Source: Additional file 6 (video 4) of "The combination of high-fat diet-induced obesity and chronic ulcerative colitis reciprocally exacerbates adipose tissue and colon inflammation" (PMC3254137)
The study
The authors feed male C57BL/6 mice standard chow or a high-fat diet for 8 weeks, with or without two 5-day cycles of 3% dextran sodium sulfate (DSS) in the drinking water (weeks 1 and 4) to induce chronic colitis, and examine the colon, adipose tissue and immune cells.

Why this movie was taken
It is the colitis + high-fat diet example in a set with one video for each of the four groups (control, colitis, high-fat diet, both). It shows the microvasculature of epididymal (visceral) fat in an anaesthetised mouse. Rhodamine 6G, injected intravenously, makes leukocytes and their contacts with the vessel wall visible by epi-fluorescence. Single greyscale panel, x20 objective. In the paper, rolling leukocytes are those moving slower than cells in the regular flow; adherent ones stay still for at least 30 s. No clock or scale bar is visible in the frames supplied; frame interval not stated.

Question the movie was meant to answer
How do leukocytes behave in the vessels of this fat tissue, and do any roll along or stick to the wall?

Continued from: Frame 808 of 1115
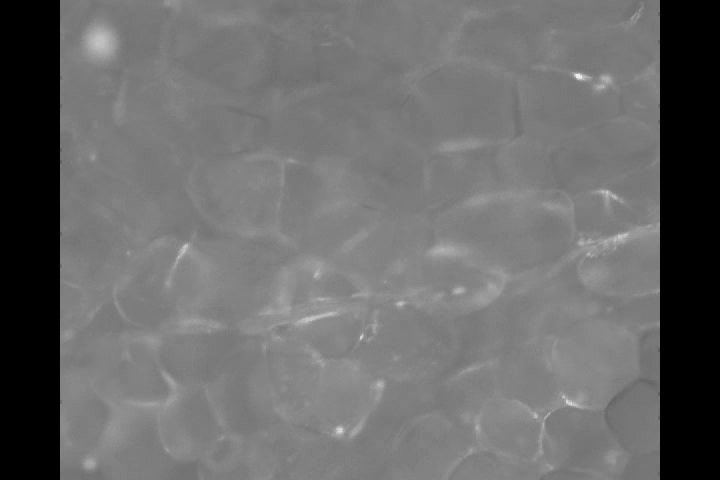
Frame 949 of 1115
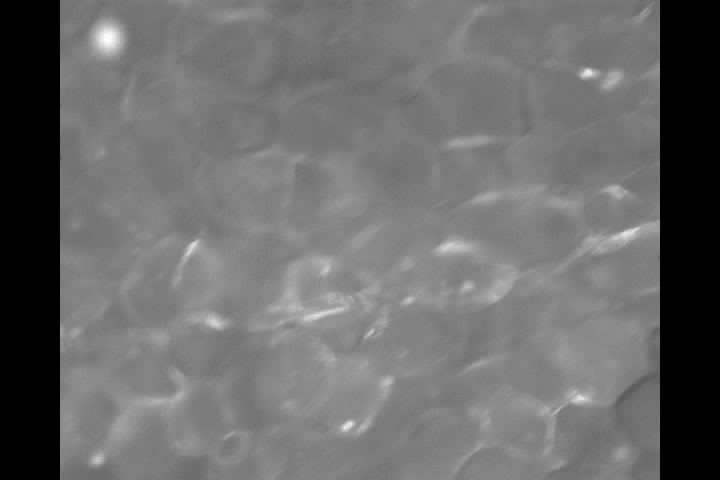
The strand continues to pass cells while the stationary ones stay. After a long quiet stretch, a bright patch lies left of the right-hand body in one captured image, and a short bright spot lies farther left in a later one. At the end a large bright body sits near the strand's left end, where the preceding image at a similar depth shows only the faint strand. Each is probably a leukocyte, cluster or platelet clump in flow, though the last comes with some loss of focus.

The fat pad wobbles slightly at first, then makes at least three sideways and upward swings with returns between, sometimes with the layer still sharp, so depth and sideways motion are only loosely coupled.

The right-hand body, the round body below and the upper-right pair keep their spacing from the adipocytes. At ordinary video rates distinct images come about four per second, so a rolling leukocyte should recur in several, a short way further each time; none of the passing bodies does. At that rate, bodies present since the start have now stayed over 30 s, which would meet the time criterion, but resident stained cells would too. The meshwork and branched body smooth out as focus softens.

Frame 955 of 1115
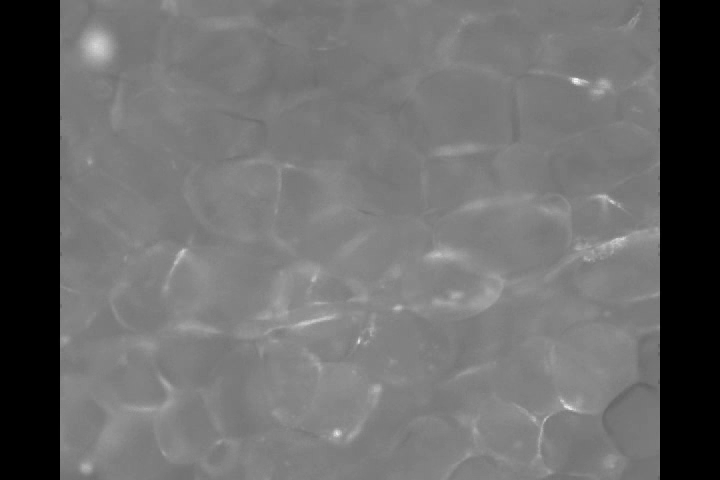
The strand exchanges one set of transient bodies for another while its fixed cells stay. The bright body near its left end is gone in the one new image of this interval, and an elongated body now lies against the lower side of the right-hand body, in the same lane where similar bodies appeared earlier. Blood cells arriving and leaving with the flow explain this best, although the depth changes in the same step; neither rolls nor can be called arrested from a single image.

The fat pad swings sideways and down as adipocyte borders and puncta sharpen, as in earlier breath-like excursions. The upper-right pair, the round body below the strand, the large elongated body and the branched body above the meshwork all travel by nearly the same amount.

The branched body's arms return with this layer, so the form is reproducible in focus, which supports a stromal cell, macrophage or capillary junction. The patches above the large elongated body are replaced by fine lines. Similar patches around frame 100 were arranged differently, so they are at least as likely to be blood cells in the vessel as fixed structures at another depth.

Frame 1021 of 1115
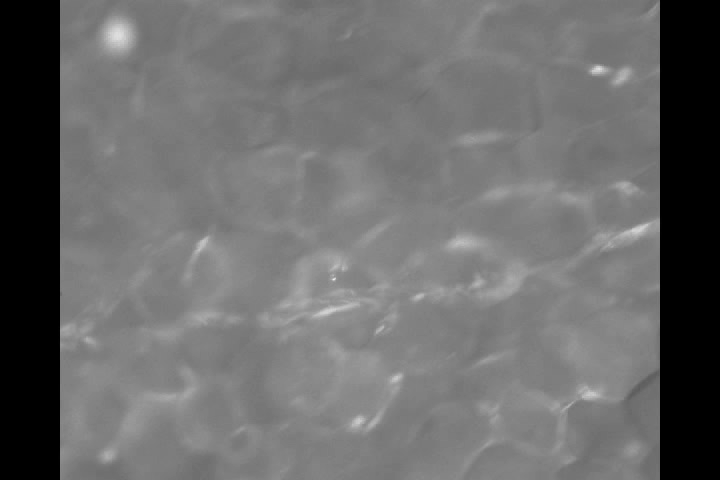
The strand keeps passing cells while its stationary ones hold their places. In the middle of the interval elongated and compact bodies lie in changing arrangements just below and left of its right-hand body, in sharp focus, and are gone again before the end. They appear in successive views without a steady advance, so separate blood cells in flow are likelier than one rolling cell.

The fat pad shifts sideways and upward, drops partly back mid-interval, recovers, then moves that way again as adipocyte borders blur, probably breathing with added gut movement. The upper-right pair, the round body below the strand, the large elongated body and the strand's left neighbour travel almost equally, so they remain arrested or resident cells.

In the final view a row of small patches fills the strand between its left neighbour and right-hand body. They emerge as depth changes, but where single cells have already been seen passing, a file of blood cells in the vessel is the likelier reading. Two minute, sharp puncta also appear above the large elongated body in that view only, close to a faint hooked line seen a little earlier; platelets or small blood cells in a fine branch would fit.

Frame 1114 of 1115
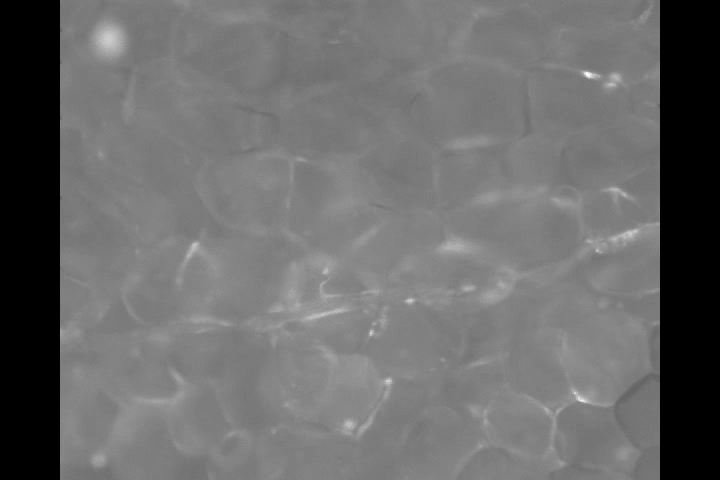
The strand is very probably a perfused microvessel, since its contents change from image to image while its fixed cells do not. Just after the start one compact bright body lies left of its right-hand body for a single image; at the mid-interval soft phase a denser row of small bodies fills the strand; later a bright streak lies along it near the left neighbour. Leukocytes or platelets in flow explain these best. None recurs a short way along the wall, as a rolling cell should.

The fat pad slides sideways and down, makes two brief swings back, then nearly settles, as breathing would produce. The upper-right pair, the round body below, the large elongated body and the strand's left neighbour travel with the adipocytes.

The two minute puncta above the large elongated body are gone at once, leaving the spot that has sat there all along. A thin hook joins that spot to the strand early on, fades, and returns at the end although focus changes little. A capillary branch filling intermittently, or a cell process moving in and out of focus, could explain it.

The movie ends without demonstrated rolling; stationary cells may include adherent leukocytes, but resident cells are not excluded.

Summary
Visceral fat packs lipid-filled adipocytes around fine vessels. Inflamed endothelium can capture leukocytes from flow, first by selectins, then by integrins. Rhodamine 6G probably collects in energised mitochondria, so leukocytes, platelets, adipocyte shells and wall cells can all be bright.

Two populations of bright bodies behave differently. One stays from frame 1 to 1114: the upper-right pair, the round body below the strand, the large elongated body, and the strand's left neighbour and right-hand body travel with the adipocytes. The right-hand body dimmed to about half by frame 460 because the layer in focus changed lastingly, not because the cell left. The other is fleeting: bright compact or streaked bodies lie in the strand for a single captured image, for example at frames 53, 303, 509, 701 and 1027, often with the pad where neighbouring images show nothing. Similar specks at 23, 361 and 453 lie among the upper adipocytes. These are probably blood cells carried through the strand and a fine capillary.

The pad swung sideways and upward about once a second at ordinary video rates, irregularly, probably from breathing with some gut movement. This blurred and split many fixed structures.

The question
Most visible traffic is fast passage, and no rolling is demonstrated. Distinct images come only about four per second at ordinary video rates, so freely flowing cells appear once and vanish; a cell rolling at tens of micrometres per second should recur, a little further along, and none does. Flow direction and speed cannot be read.

Sticking is possible but unproven. The strand's right-hand body and left neighbour are the best placed candidates, since they lie where cells pass; the upper-right pair and round body also stay. At ordinary video rates their stay is about 37 s, over the 30 s criterion, but the frame interval is unstated and resident stained cells would also stay. Diet or colitis effects cannot be judged here: the diet-only companion video shows crowded bodies rearranging from image to image in a wide vessel, but its field and vessel differ.

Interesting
First, the upper-right pair sits at the end of a thin line along an adipocyte border (frames 1, 601, 1114). Leukocytes or platelets may be lodged in a capillary rather than adherent in a venule; a perivascular cell is an alternative. Confidence is low. Labelled CD45, CD41 and CD31 antibodies with a plasma tracer would distinguish these.

Second, the strand's far right end holds a fine bright meshwork (frames 1, 601, 1114), and puncta dot adipocyte shells. These may be mitochondria in stromal cells and adipocytes, though fibrous tissue could explain the meshwork. Confidence is moderate for the shells, low for the meshwork. A mitochondrial reporter and an uncoupler would test it.

Third, a thin hook joins a long-standing spot to the strand on and off (frames 487, 573, 1027 to 1061, 1114, not at 1 or 1087), and small puncta lie along it at 802 and 1021. It could be a capillary branch filling intermittently or a macrophage process; focus could also explain it. Confidence is low to moderate for the branch. Motion-gated z-stacks with labelled plasma and macrophages would tell.

